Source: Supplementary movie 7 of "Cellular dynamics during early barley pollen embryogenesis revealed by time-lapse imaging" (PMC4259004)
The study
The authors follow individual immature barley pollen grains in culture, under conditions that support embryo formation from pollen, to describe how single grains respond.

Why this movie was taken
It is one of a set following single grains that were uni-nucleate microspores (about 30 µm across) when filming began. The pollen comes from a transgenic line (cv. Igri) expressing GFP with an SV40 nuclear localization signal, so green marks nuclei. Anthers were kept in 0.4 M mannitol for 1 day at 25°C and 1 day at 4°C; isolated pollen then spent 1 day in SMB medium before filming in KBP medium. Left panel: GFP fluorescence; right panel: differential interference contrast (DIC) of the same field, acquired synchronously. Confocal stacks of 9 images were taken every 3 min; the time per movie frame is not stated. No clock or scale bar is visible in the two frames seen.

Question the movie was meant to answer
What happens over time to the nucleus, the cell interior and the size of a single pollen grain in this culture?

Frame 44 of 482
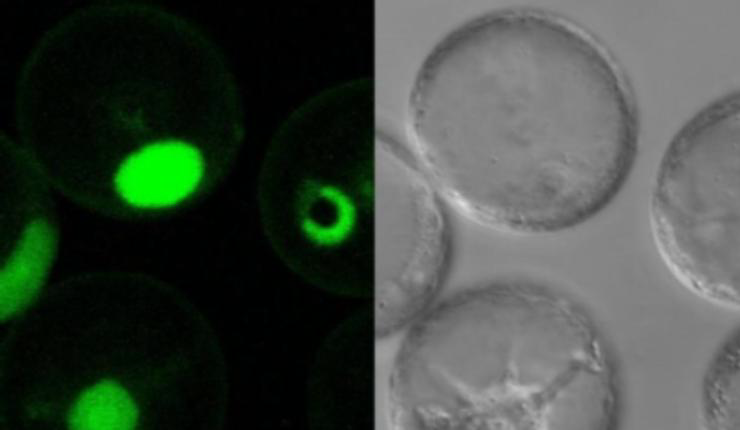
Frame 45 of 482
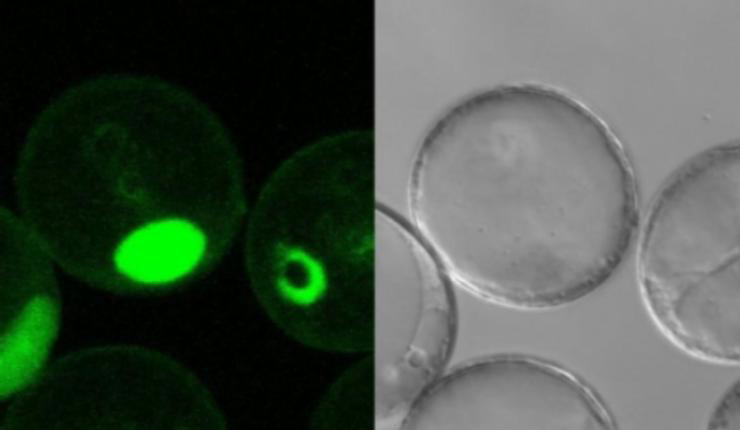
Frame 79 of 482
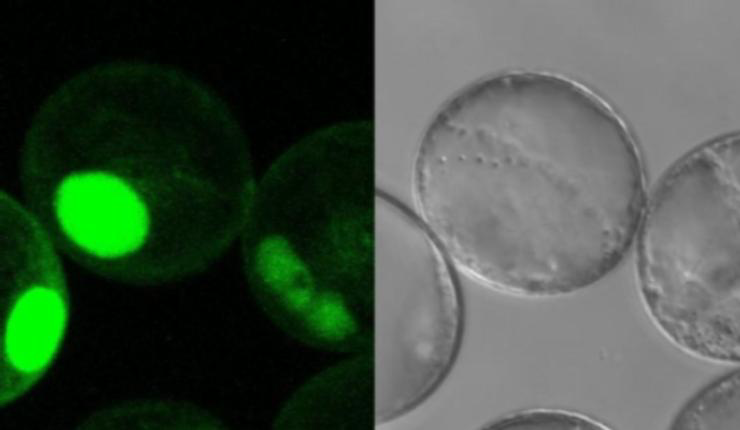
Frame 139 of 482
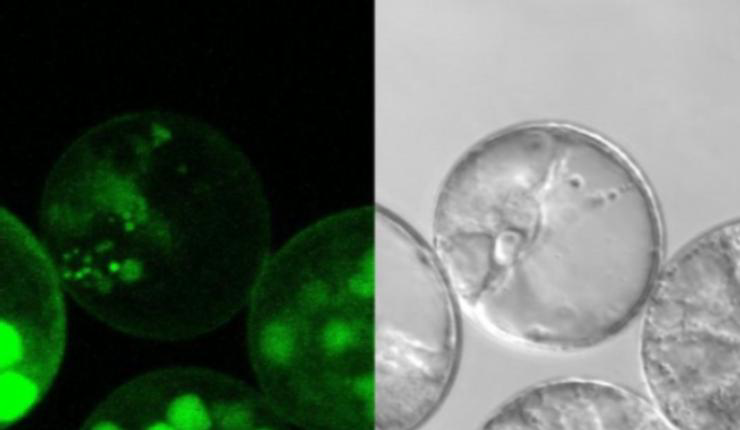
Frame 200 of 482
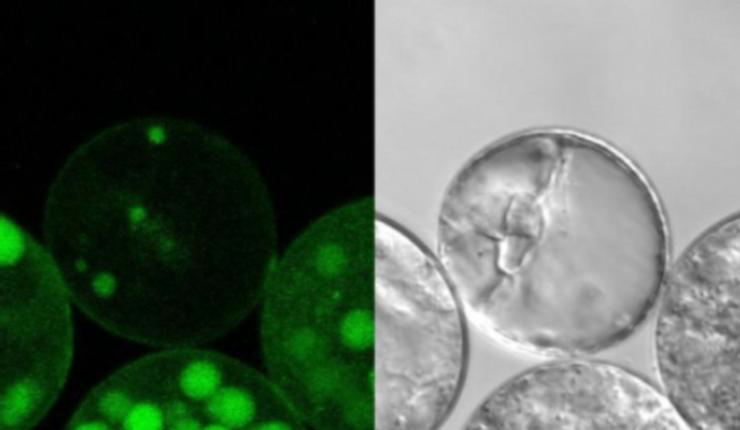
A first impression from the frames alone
A sharp partition appears soon after the nucleus opens: aborted cytokinesis or collapsed cytoplasm?. Seen: DIC shows no partition at frame 110, only granule rows bordering a sector. By frame 124 sharp straight borders and a refractile compartment occupy the place where the nuclear GFP was released, and by frame 139 they form the layout that persists for about 300 frames. Established: plant cells build a new wall soon after mitosis, and chromosome missegregation gives micronuclei, often of unequal size. Inference: an abnormal mitosis followed by misplaced wall building would explain both the many unequal GFP bodies and the partitions. The rival reading is death with cytoplasm gelling onto collapsed membranes. The close timing makes failed division a more serious candidate than the summary allows.

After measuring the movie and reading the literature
Pollen nucleus shatters, then internal partitions appear
In one cultured barley pollen grain described as failing to divide, the nucleus opened, its marker came back as many small bodies, and sharp internal partitions then appeared in a grain that was probably still alive; whether this was a failed division and whether the partitions are walls is untested.

The sequence is real, in one grain of one. The swollen nucleus of this barley microspore loses its boundary at frame 109. Its GFP lies diffuse for four frames and returns from 113 in many unequal bodies. DIC shows only granules round the sector at 108-112, outlines at about 117-119 and sharp lines by 123-124. The same frames of Video5, which shows the same field, agree. The counts of bodies are approximate, since the detector finds 2-4 blobs in an intact nucleus.

The cause is untested: there is no marker for chromatin, spindle or wall. What follows is inference.

Entry into mitosis is the likelier reading. The next grain divides twice on camera, and both times granular cytoplasm gathers before GFP spreads, as it does here. An edge grain in Video4 links a clear central zone, two nuclei, extra bright bodies and a partition. Against this, our grain shows no clear spindle zone; its nucleus dims for about ten frames first, unlike the same-field neighbour; and no body becomes a normal nucleus. The open phase, four frames, lies between those of the same field (2 and about 1) and those of Video2 and Video4 (about 7-10), so its length decides nothing.

The wall claim is weaker. Partition delay after GFP return is about 4-10 frames here, near zero in Video4 and about 5-15 in Video2, but no straight wall is visible within about ten frames of either same-field division. The boxes are one-sided, lie near the old edge of the cytoplasm and do not separate daughter nuclei. Folded vacuole membranes could look the same.

Death at the time of partitioning is unlikely. Beaded strands still change position at 172-264, and motion exceeds background until about 456, although Brownian motion could contribute. The persistence score returns to baseline after about 222-240, so long persistence of the layout rests on the eye.

The source reports this grain as 1 of 70, with a nucleus that disintegrated into micronuclei without dividing. Its text, captions and Figure 9 do not mention partitions. Supplementary figure 3 shows this experiment but could not be opened. Micronuclei and incomplete walls together are known from Miscanthus microspore culture, and irregular walls from Brassica. What is left as new is the live order in a single barley grain. A histone marker with a callose stain would decide both questions.

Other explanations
(a) Nuclear breakdown without mitosis (the authors' wording), partitions being folded vacuole membranes: about 0.27. FOR: gradual dimming first, no spindle zone, many unequal bodies, partitions near the old cytoplasm edge, same-field divisions show no comparable early lines. AGAINST: abrupt release with re-concentration, cytoplasm gathering as in 2 of 2 neighbour divisions, the Video4 relative.
(b) Death with gelling cytoplasm at 110-139: about 0.1. FOR: fading GFP, irregular outlines, later shrinkage. AGAINST: GFP re-concentrates; strands to about 264; motion until about 456; size kept until about 430-440. Brownian motion could survive in a dead vacuole.
(c) Focus, gain or splice artefact: under 0.03; the gain step at 140-141 falls after the event and Video5 agrees.
(d) Partition before opening: rejected.
Mitosis with membrane rather than wall partitions is also possible and is included in the 0.6.

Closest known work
Nearest, opened in passages: PMC3747323, Miscanthus microspore culture: micronuclei, lagging chromosomes, anaphase bridges and incomplete first walls in fixed material. Same: both defects in one culture. Differs: unbalanced hybrid, no live order in one grain.
PMC4658426, opened in passages: gapped, irregular callose-rich walls in Brassica embryogenic microspores; no hits for micronuclei in the passages searched.
PMC4259004, source, opened: same grain, fragmentation reported, partitions not in the text or captions read.
PMC5521839, abstract only: micronuclei with mini-spindles join cytokinesis in poplar meiosis.
PMC6019037, abstract only: cell death in stressed barley microspores.
Left as new: only the live order, fragmentation then partitions, in one barley grain.

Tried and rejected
Pattern score as proof of persistence: fell to baseline after about 222-240. First peak measure for this grain: its box included the bright neighbour, replaced by a circular mask. Partition before opening: not seen. Flicker and gain step: miss the event. Video5 as a replicate: same field. Open-phase length and wall delay as proof of mitosis or wall: neither discriminates across the four comparison divisions. Wall delay was read by eye, not measured.

